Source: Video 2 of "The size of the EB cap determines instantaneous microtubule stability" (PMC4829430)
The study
The authors grow microtubules from purified proteins in a microfluidic channel, remove free tubulin suddenly, and follow individual microtubule ends by TIRF microscopy. No cells are present.

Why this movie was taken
It is a tubulin washout with a fluorescent end-binding (EB) protein present. Microtubules (porcine tubulin, Alexa568-labelled, blue) grow from stabilised seeds fixed to the glass, roughly along the flow direction. Mal3-GFP (yellow), the fission yeast EB protein, reports the EB binding region; it is kept at 200 nM throughout. Tubulin is 20 µM before washout and zero after; solution exchange takes about 0.2 s. Images were taken at 4 Hz. The printed clock is in seconds, from -31.25 to 13.00, with washout at 0. Scale bar 3 µm. Background was subtracted in the image. The side block carrying the clock and scale bar probably shows raw tubulin-channel background, as in the related figure; the caption does not say so.

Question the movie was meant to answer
How do each microtubule and its Mal3-GFP signal behave before and after tubulin removal, and do individual microtubules differ?

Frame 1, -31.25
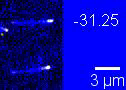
The growing microtubules here are at steady state, with about 31 s to go before tubulin is removed. Tubulin dimers add to each end carrying GTP, which is hydrolysed after incorporation, so a young, stabilising cap sits ahead of an older GDP lattice that is prone to depolymerise. Work elsewhere shows that EB proteins bind and unbind rapidly and that Mal3 binds this young region over ten times more tightly than the GDP lattice (PMC3368265); EBs may also speed its maturation. Mal3-GFP therefore reports the balance between addition and maturation.

Two microtubules, each with roughly 5 µm visible, carry a dense Mal3 comet at the same-facing end, while their shafts bind little. The comets imply that these ends are growing, probably as plus ends, though a single frame cannot show elongation. The lower comet has a fainter tail toward the older lattice, as expected if binding sites decay with age. A third microtubule, mostly out of view, also carries a comet; a small Mal3 spot beside it has no clear microtubule. Weak signal at the opposite ends could mark slowly growing minus ends.

Washout will stop addition while maturation continues. Because Mal3 stays at 200 nM, comet loss should mean lost binding sites, and the delay before shrinkage will test how long the cap protects each end.

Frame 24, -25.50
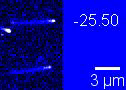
All three microtubules keep their caps and continue to grow, though unevenly, so the ends now show the elongation that the comets only implied. The upper and lower ends hardly move until about -28, then gain roughly 0.2 µm each in the remaining 2.5 s (the lower slightly less, close to the limit of resolution). The partly visible third advances about 0.3 µm, mostly in the second half.

As the third end advances, its Mal3 comet becomes larger and brighter. Faster tubulin addition probably lays down young lattice sooner than it matures, enlarging the EB binding region; an unseen second end nearby could also add signal. The upper and lower comets lose about a third of their Mal3 by -29.75 while their ends stand still, as expected if sites mature without replacement, and regain part of it as growth resumes, though focus may contribute. Near -28 s, shafts and comets dim and blur together, then recover, which suggests brief defocus rather than cap loss.

The small Mal3 spot stays put as its Mal3 signal weakens, so it shows no evidence of a growing end. Cap size thus already differs between microtubules before washout.

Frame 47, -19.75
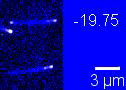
The upper microtubule now concentrates Mal3 at both ends. Its opposite end had only a faint signal, which strengthens from about -22.50 into a distinct spot while shifting outward by roughly 0.15 µm. This is probably a slowly growing minus end, since EB1 tracks growing minus as well as plus ends in other work (PMC2761489); another microtubule's end arriving there is possible. A steady seed label would explain neither the rise nor the shift.

The three established ends stay capped and extend by about 0.2 µm each, but the lower end gains nearly all of this by -22.50 and then pauses while the other two keep growing. Its cap keeps strong Mal3 through the pause, so binding does not simply follow net elongation; tubulin may still come and go at a tip that is not lengthening. A patch about 0.8 µm behind its tip probably marks lattice that matures late or unevenly. The upper comet flickers but holds its average strength as it grows. Near -21.75 all comets dim together and then recover, favouring defocus over simultaneous cap loss.

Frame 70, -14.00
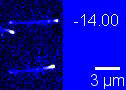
The lower end pauses until about -16.25, then resumes growth and rebuilds its cap, while the upper and third ends grow throughout by about 0.15 and 0.3 µm. During the pause the lower tip's Mal3 weakens near -18.75, leaving the patch behind it more prominent, while the other two comets stay bright. This argues against whole-field defocus, though the tip could have lifted briefly from the glass. From about -16.25 the tip advances nearly 0.2 µm in 2.25 s and carries a continuous, brighter comet: new lattice probably forms faster than it matures. The rear patch barely advances, as expected of older sites left behind rather than carried with the tip. The upper end's Mal3 stays near its earlier average, so the amount of young lattice changes independently on each microtubule.

The opposite ends change too. A Mal3 spot appears on the lower microtubule by -17.75, lasts through -15, then fades to near shaft level without clear shortening. The upper one's spot dims while shifting outward by about 0.1 µm. Both probably are minus ends gaining and losing small caps as addition fluctuates.

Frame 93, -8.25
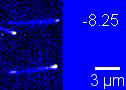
The two long microtubules are now diverging: the lower builds its cap in a burst of growth while the upper gradually loses binding sites. Most of the lower end's roughly 0.3 µm gain comes by about -11, when its comet is largest. Growth then slows and the trailing Mal3 thins to patches, as expected if young lattice matures faster than it is replaced. The upper end gains only about 0.1 µm and its comet weakens steadily from about -11, with only slight late dimming elsewhere, so whole-field defocus is unlikely. The third end advances about 0.2 µm with a compact cap.

At the opposite ends, the upper spot fades with at most 0.1 µm of retreat. On the lower microtubule, a second spot appears about 0.5 µm inside the outermost one near -13.5, and the two coexist until about -12.5. The inner spot brightens, drifts outward by about 0.25 µm and weakens as the two merge, while the outermost lattice stays put. A single minus-end cap does not explain two spots; a second microtubule growing along this one, or protofilaments catching up unevenly, is possible.

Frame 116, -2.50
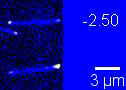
The three microtubules approach washout with very different amounts of young lattice, and their growth is diverging too. The lower end gains about 0.35 µm, a little faster toward the end, and keeps a large, dense Mal3 cap, so its earlier slowdown was only a fluctuation. The third end advances little more than 0.1 µm and is almost still from about -4; its comet first loses its tail, then contracts to a small spot with about half its earlier Mal3 by -2.50. Sites are probably maturing there faster than slowing addition replaces them. The lower cap stays bright, which argues against general defocus. The upper end gains about 0.1 µm with a persistently weak cap.

The upper microtubule's opposite end regains Mal3 from about -7 and brightens strongly by -3.50 as the spot shifts outward by 0.15–0.2 µm. That fits slow minus-end addition better than a Mal3 cluster stuck to the end, though an arriving microtubule end remains possible. The lower microtubule's opposite spot fades, then weakly returns.

If Mal3-binding lattice sets protection, the lower end should outlast the other two once tubulin is gone.

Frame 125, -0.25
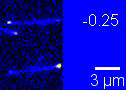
The three microtubules reach washout, a quarter second away, with unequal reserves of young lattice. The upper end has the least: its Mal3 fades nearly to shaft level with no resolvable growth, so maturation has probably caught up with slow addition. It has not shortened, so whatever cap remains still holds.

The lower end gains about 0.1 µm and stays the most heavily capped. Mal3 patches trail up to about 1 µm behind it near -1.75 and then largely vanish while the tip stays bright, as expected if older sites mature while addition renews the front.

The third end barely advances. Its comet brightens a little between -1.75 and -0.75, then dims again, and stays well below its strength before -5: a flicker on a cap that has lastingly shrunk.

The upper microtubule's opposite end stays bright, with under 0.1 µm of outward shift, which fits slow minus-end growth without proving it. The lower one's opposite spot fades into the shaft.

If binding sites measure protection, the upper end should fail first.

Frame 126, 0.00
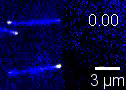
Most free tubulin leaves within this quarter second, so the ends are losing the supply that renews their young lattice, but none has begun to shrink. The side block's signal, probably raw tubulin-channel background, collapses to scattered speckle within one 0.25 s frame. That fits the roughly 0.2 s solution exchange and supports this reading of the block.

All three tips hold position within resolution and keep their Mal3 ranking: the lower end has a dense cap, the third a small bright comet, and the upper almost none. Its opposite end also keeps its spot. EB1 and EB3 exchange at tips in under a second in other work (PMC6398475), and Mal3 probably does too, so the comets that remain probably reflect surviving binding sites rather than trapped protein. The slight brightening of the third comet is within its earlier flicker.

Once exchange is complete, GTP hydrolysis and Pi release should erode each cap without replacement, and any dimming will report maturation and subunit loss alone.

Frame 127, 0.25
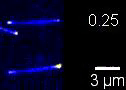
Tubulin washout finishes in this interval, and the caps outlast it: all three ends have lost their supply of subunits, yet none shortens. The side block's residual speckle at 0.00 disappears by 0.25, so exchange was still finishing then, in keeping with its roughly 0.2 s duration.

The lower end keeps its dense Mal3 cap, the third its compact comet and the upper its weak one, with all tips in place within resolution. Mal3 looks slightly clearer at several weak sites at once, including the upper tip and the lower microtubule's opposite end. With little or no tubulin left to add, this probably reflects lower background or flicker rather than new binding sites.

With the background gone, both long microtubules show a dimmer tubulin stretch, a little over 1 µm long, starting about 1 µm inside the opposite end. These are probably the seeds: in this study's washout without EB protein, a similar dim stretch survives after brighter lattice shrinks away on both sides. The lattice beyond them would then be minus-end growth.

A quarter second is probably too short for hydrolysis and Pi release to erode these caps visibly. Their persistence shows that protection does not require continuous addition, at least this briefly.

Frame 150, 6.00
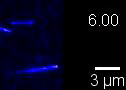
With no tubulin to replace young lattice, the caps mature and the weaker ends fail first, in the order their Mal3 reserves predicted. The upper end goes first: its faint Mal3 lasts until about 1.25, then vanishes as the tip starts to move. Its exposed GDP lattice peels away at about 1.1 µm/s, slowing to about 0.2 µm/s from 4.25 after most of roughly 3 µm is lost. It is probably nearing its seed.

The third end holds while its comet dims, still bearing a spot at 4.00. That spot is nearly gone by 4.75, and about 0.5 µm is then lost by 6.00, at about 0.4–0.5 µm/s. The lower comet loses half its Mal3 by about 2, yet its tip retreats only 0.3–0.4 µm and keeps a small spot. Some sites therefore outlast the bulk of the cap, and slow subunit loss probably precedes collapse.

The opposite ends also shorten. The lower one creeps inward, then from 2.5 retreats at about 0.3 µm/s with some Mal3 still on it, losing about 1 µm in all and stopping near 5 where the dimmer, probable seed begins. The brighter upper one's Mal3 fades by more than half before it retreats 0.3–0.4 µm from after 4.00. Both behave as dynamic, capped minus ends.

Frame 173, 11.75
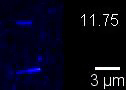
The heavily capped lower end now fails last, as its Mal3 reserve predicted, while the upper microtubule shrinks to what is probably its stabilised seed. The lower tip loses its persistent Mal3 spot after 6.25; the whole field blurs at 6.50–7.00, and when focus returns the spot has not. Loss of these last sites thus coincides with its fastest retreat, about 0.5 µm/s between 6 and 7. It then slows to about 0.3 µm/s and quickens again from about 10.75, losing about 2 µm in all, well below the upper end's initial 1 µm/s. Scattered Mal3 returns along the remaining lattice, and from about 11 a weak spot moves back with the tip. Late-maturing lattice may slow peeling, but weak Mal3 binding to GDP lattice could look similar. The opposite end holds steady, probably stopped at the seed.

The upper microtubule's growing end loses a last 0.2 µm and stops by about 6.75. Its opposite end loses another 0.7 µm by 8.75, then stops, leaving a stable segment of roughly 1.9 µm (compression blurs its limits) without a Mal3 cap. The third end retreats about 1 µm by 8.00 and leaves view by about 9, still carrying some Mal3 while visible. A stationary tubulin spot near the lower microtubule becomes clearer, probably surface-bound material rather than growth.

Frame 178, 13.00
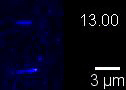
The lower microtubule is still losing GDP lattice from its growing end, yet Mal3 stays bound there. The tip retreats about 0.4 µm, mostly before 12.75, close to its earlier average rate, and the Mal3 spot moves back with it, flickering around a steady level. Without free tubulin, this signal cannot report new GTP lattice. The end has probably eroded to a patch of late-maturing sites, or Mal3 is binding the shrinking end itself; in other work EB1 foci were absent from depolymerising ends (PMC2761489), so the second would be unusual. A second spot about 0.7 µm behind at 12.75 lasts only one frame. Mal3 signal therefore does not guarantee arrest, though it may mark lattice that slows peeling.

The upper segment of roughly 1.9 µm stays put without a Mal3 cap, as expected if its stability comes from the seed. The lower microtubule's opposite end also holds.

Across these three microtubules, richer Mal3 at washout went with later collapse: upper, third, then lower. That supports a protective role for the binding region without proving it.

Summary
Microtubule ends persist while tubulin addition renews young, Mal3-binding lattice faster than that lattice matures into unstable GDP lattice. From -31.25 to -0.25, the lower, third and upper growing ends gained about 1.3, 1.2 and 0.8 µm in pauses and spurts, while their caps fluctuated independently. In the last 4 s the lower end grew at about 0.07 µm/s, the third at about 0.01 and the upper not measurably. By washout the lower cap was dense, the third small and the upper almost gone.

Tubulin disappeared between -0.25 and 0.25, yet all ends first held. With no renewal, the Mal3 regions then faded and the ends failed one by one: the upper from about 1.25, the third at about 4.5, and the lower after about 6, following slight early retreat. The upper end initially shrank at about 1.1 µm/s; the lower averaged about 0.33 µm/s. The opposite ends also shortened. By 13.00 the upper microtubule was a stable remnant without a Mal3 cap, probably its seed (about 1.9 µm, though compression blurs its limits), while the lower end was still shrinking with a Mal3 spot.

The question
Before washout, each microtubule grows slowly with a fluctuating Mal3 comet (-31.25, -14.00, -0.25). After washout, Mal3 signal outlasts free tubulin (0.25), then declines, and shrinkage follows after a delay. Individuals clearly differ in growth, cap size, delay and shrinkage. Collapse order matches Mal3 ranking at washout, shown by -0.25 and 0.25 against the frames from 1.25 to 8.75.

The movie answers the descriptive question clearly, but only partly shows why the microtubules differ. With three growing ends, Mal3 amount is confounded with growth rate just before washout, which ranks the ends the same way. A residual Mal3 spot on the retreating lower end shows that local signal does not guarantee stability.

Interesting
1. The opposite ends probably carry their own caps. Before washout they extended outward by about 0.5 µm (upper) and 0.3 µm (lower), then shortened up to dimmer tubulin stretches that are probably the seeds. The weakly labelled lower one started at 2–3 s, the brighter upper one after 4 s, echoing the other ends. The study's EB-free washout also leaves dim seeds after both sides shrink. I am fairly confident of minus-end growth; polarity-marked seeds would test it.

2. Mal3 remains on slowly shrinking lattice, and from about 11 a weak spot moves back with the lower tip without tubulin. Late-maturing patches may slow peeling, or Mal3 may bind GDP lattice or the shrinking end itself. Confidence is low; varying Mal3 concentration, single-molecule dwell times and slowly hydrolysed GTP analogues could separate these.

3. The lower end stopped lengthening for about 6 s (-22.5 to -16.25) yet kept most of its Mal3, whereas after washout it lost half within about 2 s. Tubulin probably kept exchanging at the paused tip and renewed its sites. I am confident of the pause, less of its cause; finer tip tracking with single labelled tubulins would test it.

4. The upper end nearly lost its Mal3 before washout yet kept a faint signal and did not collapse until about 1.25. Few binding sites may suffice for brief protection. I am moderately sure of the delay, not its cause. Calibrated molecule counts and washouts triggered at different cap sizes, across many ends, could define the threshold.

